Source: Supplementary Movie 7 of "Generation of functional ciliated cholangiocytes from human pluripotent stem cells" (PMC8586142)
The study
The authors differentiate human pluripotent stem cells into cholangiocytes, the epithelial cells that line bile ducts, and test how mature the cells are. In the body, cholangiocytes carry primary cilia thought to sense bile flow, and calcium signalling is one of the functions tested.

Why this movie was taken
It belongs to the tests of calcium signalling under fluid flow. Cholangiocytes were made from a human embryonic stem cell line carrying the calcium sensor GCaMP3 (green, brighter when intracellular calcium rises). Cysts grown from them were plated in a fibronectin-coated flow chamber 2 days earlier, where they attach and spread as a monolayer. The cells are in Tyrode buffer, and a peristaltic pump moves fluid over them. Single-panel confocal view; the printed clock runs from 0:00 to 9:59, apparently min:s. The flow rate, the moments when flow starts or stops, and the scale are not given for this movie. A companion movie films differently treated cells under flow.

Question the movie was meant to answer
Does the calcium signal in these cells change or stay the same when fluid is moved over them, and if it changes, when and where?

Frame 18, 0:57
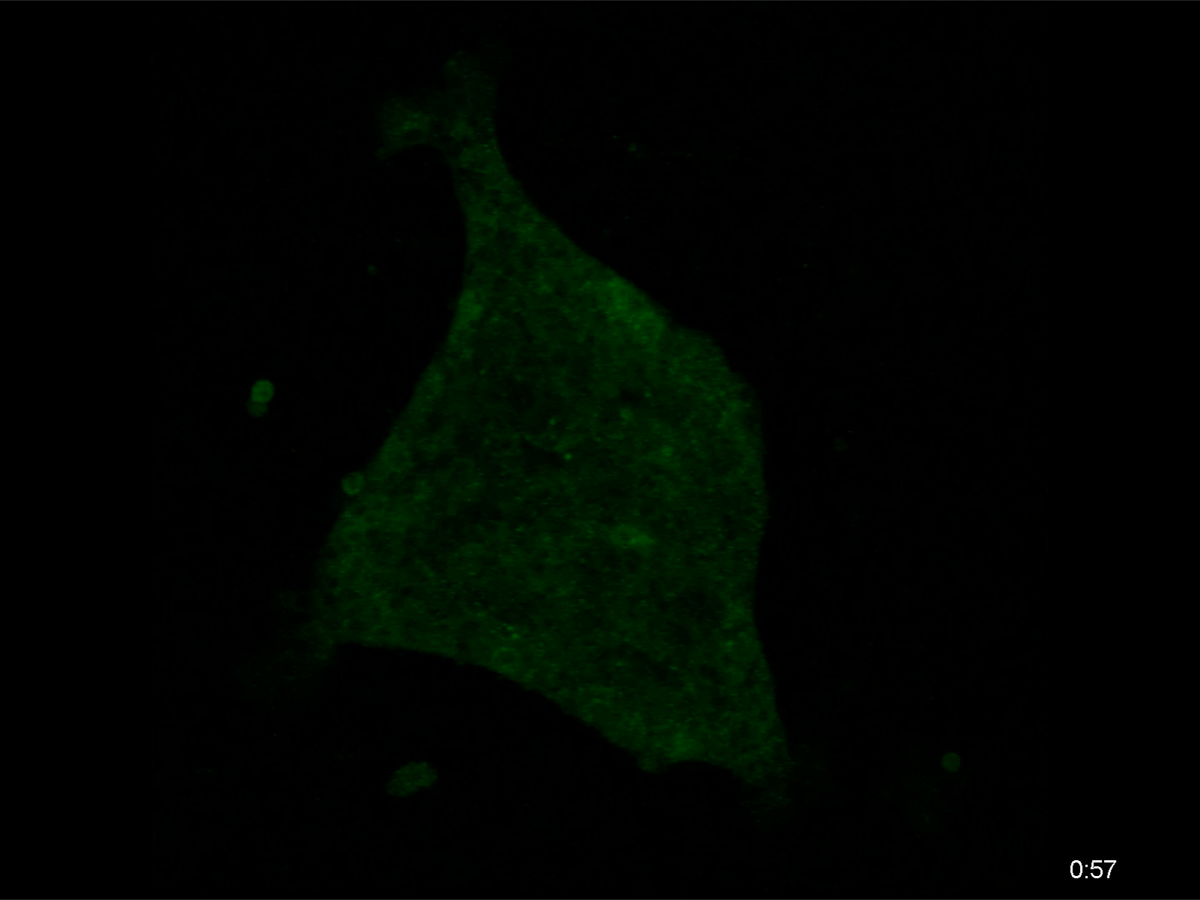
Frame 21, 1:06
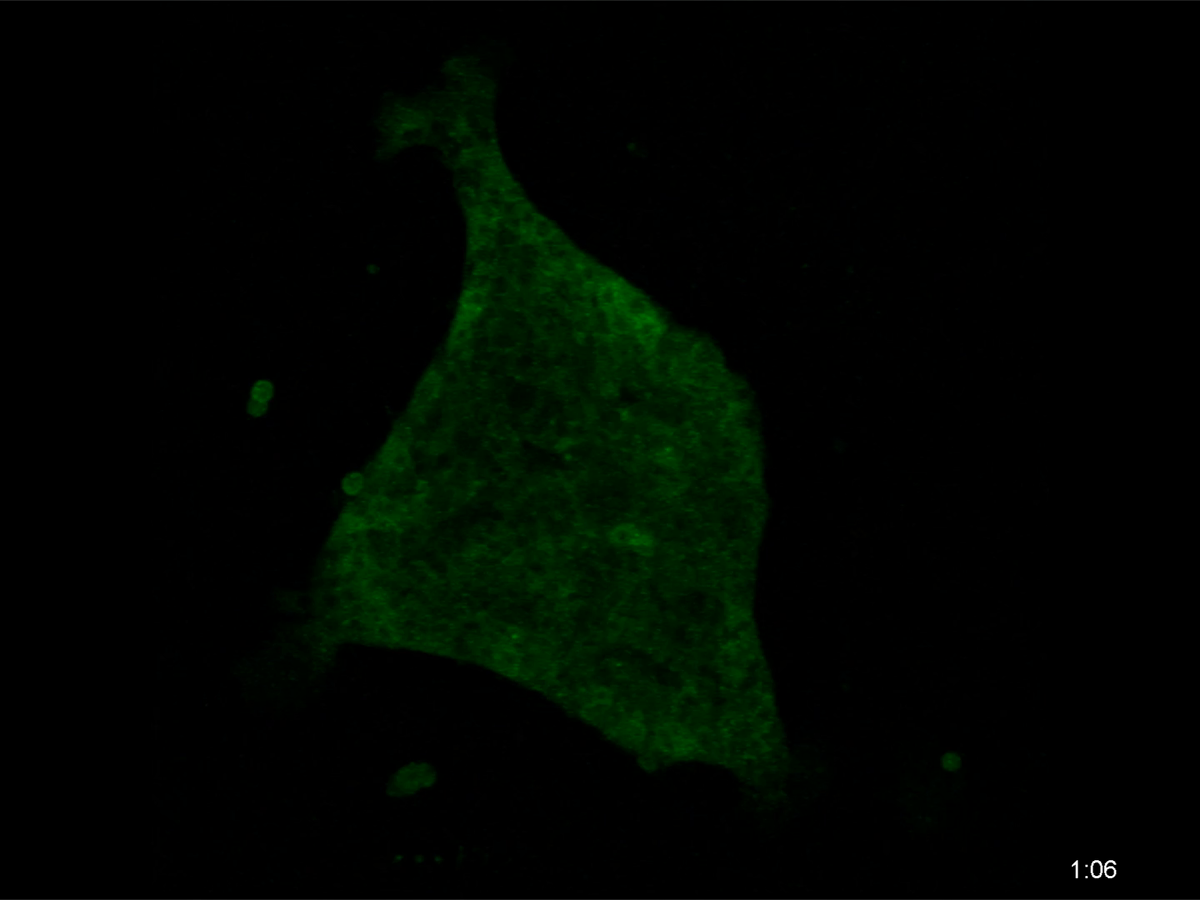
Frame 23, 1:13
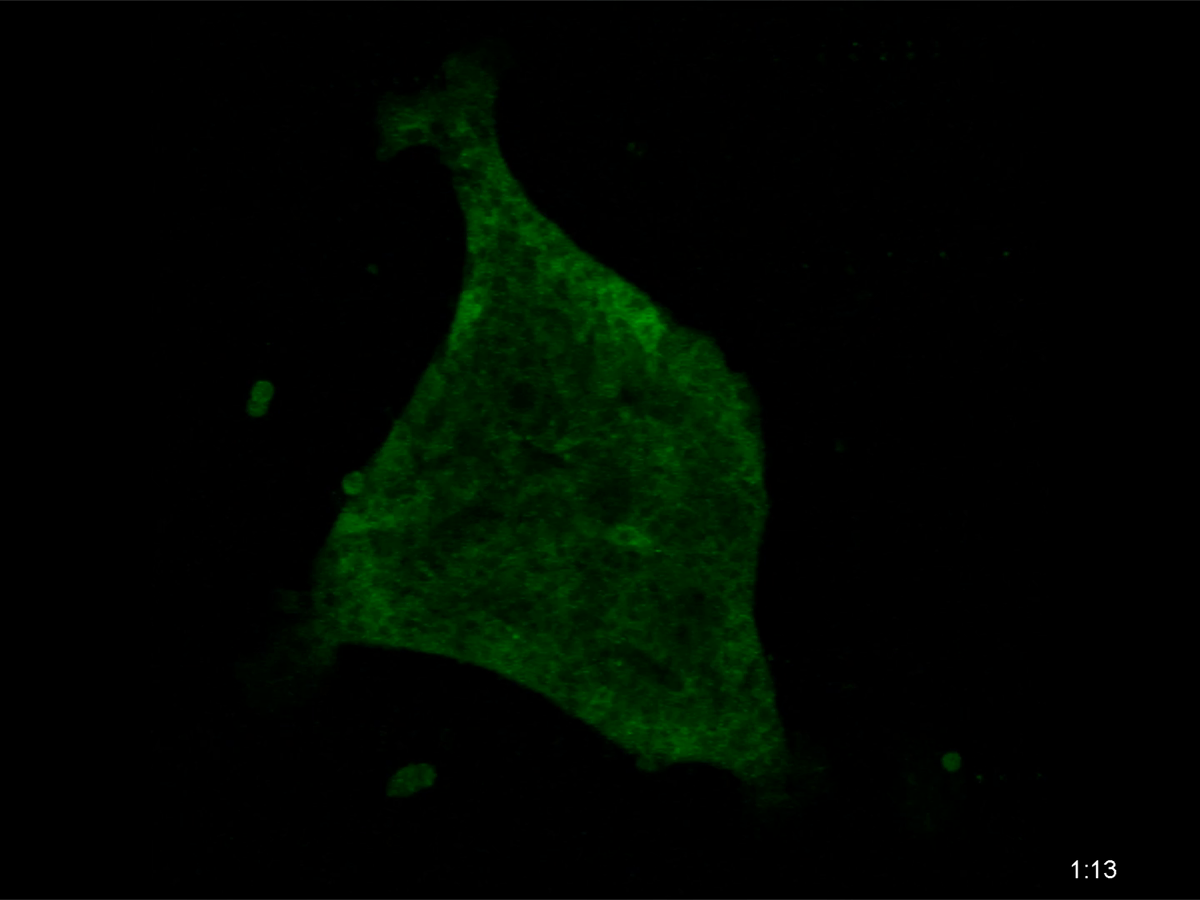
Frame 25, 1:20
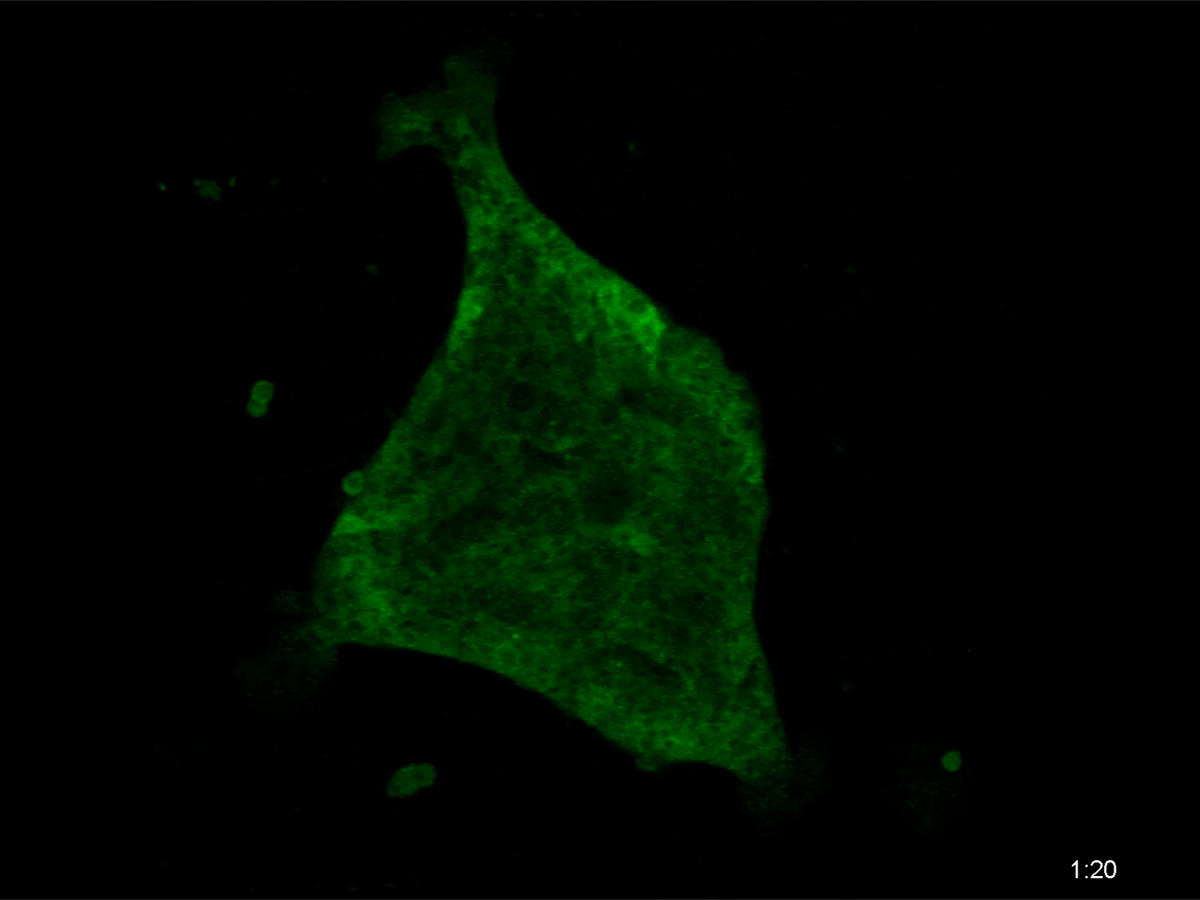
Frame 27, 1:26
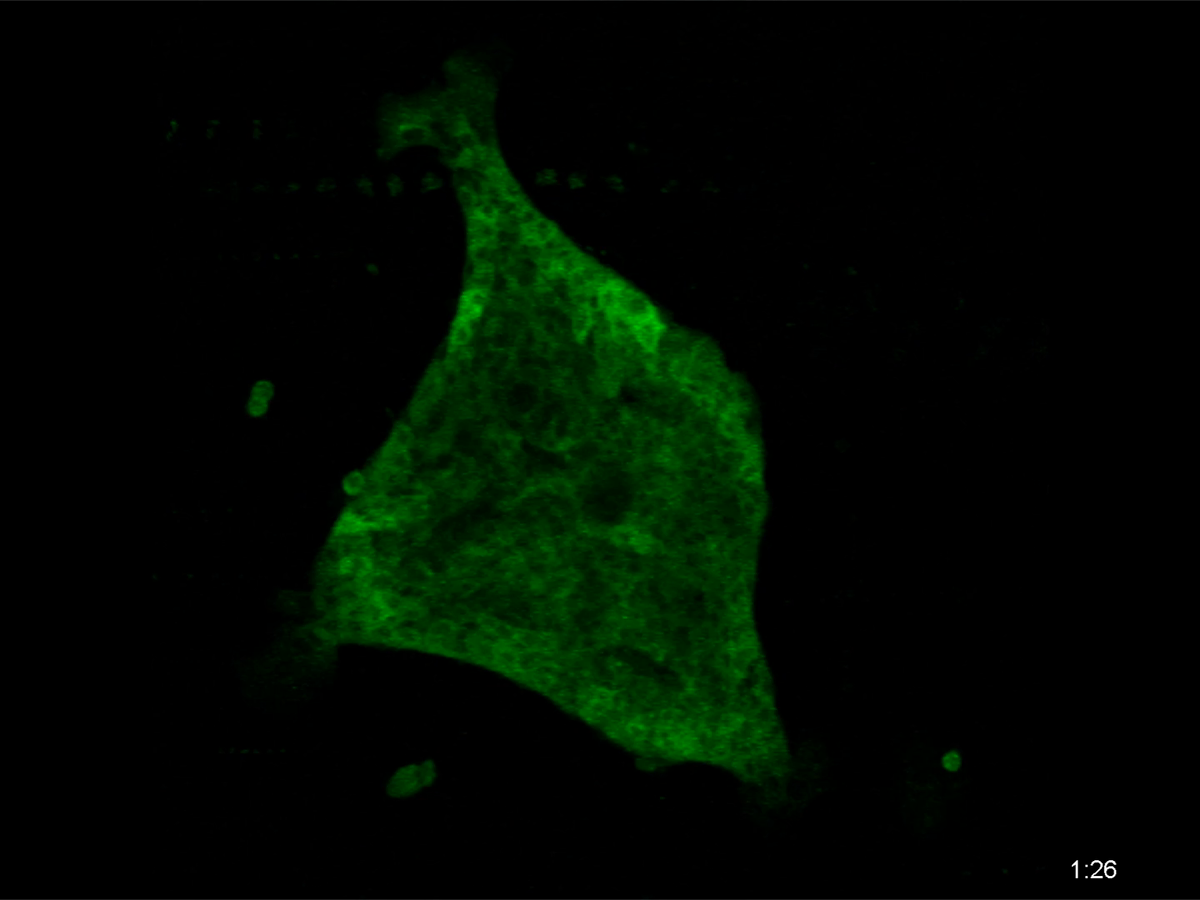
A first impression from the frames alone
Detached cells upstream of the sheet join the flow response at about the same time as the sheet. Seen: the detached bodies brighten during the shared rise, and one lobe of the upstream pair had almost doubled by 0:57, when the sheet was only about 1.4 times its start. Debris movement suggests flow runs from this pair toward the shoulder. Inference: if so, ATP released by the visible sheet should be carried away from the pair, so the sheet is unlikely to have triggered it. That leaves three options: a response of each cell to shear, autocrine ATP, or a chemical or temperature change arriving in the moving buffer after a tubing delay. The last option would also explain the lag of about 15 s and the lack of an initiating cell. Unseen cells farther upstream could still supply ATP, and focus shift affects the bodies.

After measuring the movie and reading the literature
Lone upstream cells join the flow response
In one movie, one pair of loose rounded cells about 0.1 mm upstream of a bile-duct cell sheet brightened with the sheet, or a few seconds ahead, soon after fluid began to move, so the visible sheet probably did not trigger it; the cause was not tested.

What would settle the cause (dye in the inflow, apyrase, reversed flow) cannot be run on a movie, so only timing and geometry are shown here, for one pair of bodies in one movie.

The first reader was right about the pixels. A touching pair of rounded bodies lies off the left margin of the sheet, roughly 0.1 mm away. At 0:57 its lobes were at 1.81 and 1.74 times baseline, the sheet mean at 1.40. Equal-sized discs drawn over the sheet almost never reached that level so early. Both lobes cross 1.5x before nearly all of the sheet, at 50 and 54 s against 59 s. The lead is small, one to three frames, and not uniform: the upper lobe departs early, while the lower lobe departs with the sheet and then climbs faster. The lead in the shape fit is within the spread of the sheet's own patches. "At about the same time" is therefore the safe wording.

Flow direction, which the reader inferred, can be measured. Debris streaks reappear at the same height in the next frame to the right in 40 cases and to the left in 3, so the pair is upstream. Streaks first appear at about 30 s, with none in frames 1-9, giving a lag of 10-17 s depending on how onset is defined. Lack of debris does not prove lack of flow before that.

Together this makes it unlikely that the visible sheet triggered the pair, and contact with the sheet appears unnecessary. It does not choose between shear on each cell, autocrine ATP, and something carried in the fluid.

Two measurements pull apart. Sheet onset is slightly later downstream, at near debris speed, and a plane fitted to the sheet predicts the bodies' first crossing to about 1 s. But an equal gradient runs across the flow, the plane explains a fifth of the variance, the row band beside the pair shows no downstream delay, and at 1.5x all six lobes and bump run ahead of it. The sheet takes about 40 s to rise; 10 of 11 large ATP-treated patches took 3-8 s. EGF-treated cells under flow stay flat, one isolated patch included.

Focus does not readily explain 2-5 fold rises in objects of stable size, though one faint speck also brightened.

The paper plots only the sheet outline for this field and, in the passages read, neither mentions the loose bodies nor tests released ATP. ATP released by mechanically stressed cholangiocytes is already published. This is a modest new case.

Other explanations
Visible sheet triggers the pair (about 7%). For: similar timing; the lower lobe's departure is not earlier than the sheet's; this line responds to ATP. Against: flow runs away from the pair (40:3), no contact in view, upper lobe early.
Focus or display change (about 6%). For: the pair's centroid shifts about 4 px as its lower lobe brightens; background noise falls as cells brighten; hazy corner patches change; one faint static speck near (375,270) brightens about 2.4x, unresolved as cell fragment or optical effect. Against: upper-lobe half-max area stays 371-411 px, sheet shift stays under 1 px, objects rise 2-5x with different peaks and decays, and 2 faint specks fade while cells rise.
Dying cells taking in calcium (about 2% for the shared rise). For: the upper lobe's late sustained signal. Against: all 4 objects rise within about 10 s of each other after debris appears, and most recover.
Temperature or composition of the buffer is part of reading 2; the flat EGF control argues against a general effect, but its flow rate is not stated and EGF may change receptors.

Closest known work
Nearest opened: PMC8548913, mouse cholangiocytes. Hypotonic stress acts through Piezo1 and Pannexin1 to release ATP; apyrase and P2X4 block reduce the calcium rise; described as cilium-independent; spread to neighbours relies on ATP. Same: mechanical calcium response with autocrine/paracrine ATP in cholangiocytes. Differs: no flow, no upstream/downstream comparison. Left as new: only that 1 isolated pair upstream of a stem-cell-derived sheet joins the flow response. It cites MDCK work whose title says shear-induced calcium is ATP dependent whatever the cilium (reference seen, paper not opened).
PMC6297820 (opened): sheared endothelial cells release ATP locally and calcium starts there. Differs: endothelium.
PMC6190056 (opened): separates shear from ATP in a Y-shaped channel, endothelium; the kind of control missing here.
PMC3797415 (abstract only): flow-driven Cx30 ATP release in collecting duct.
PMC7334031, PMC4448211 (abstracts only): ciliary calcium responses to flow.
PMC5874059 (abstract only): flow-carried signalling waves in Dictyostelium.

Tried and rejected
First mask for the lower lobe was empty; redrawn from images. A 3-SD onset rule favoured the sheet, whose mean has little noise; replaced by equal-size discs. Half-peak time of the upper lobe (182 s) is invalid because of its second rise. Row-scan delay as the source of the vertical gradient rejected: repeated debris copies on one row imply whole-frame averaging (inference). Debris speed does not vary with height in the image (rho 0.05, p 0.75). The plane's permutation p (0.0014) treats touching lobes as independent; with 4 objects the best possible p is about 0.04. Adding distance to the sheet edge did not remove either gradient (R2 0.41 to 0.46). Searches for rounded cells answering flow and for medium-exchange artefacts found nothing close.

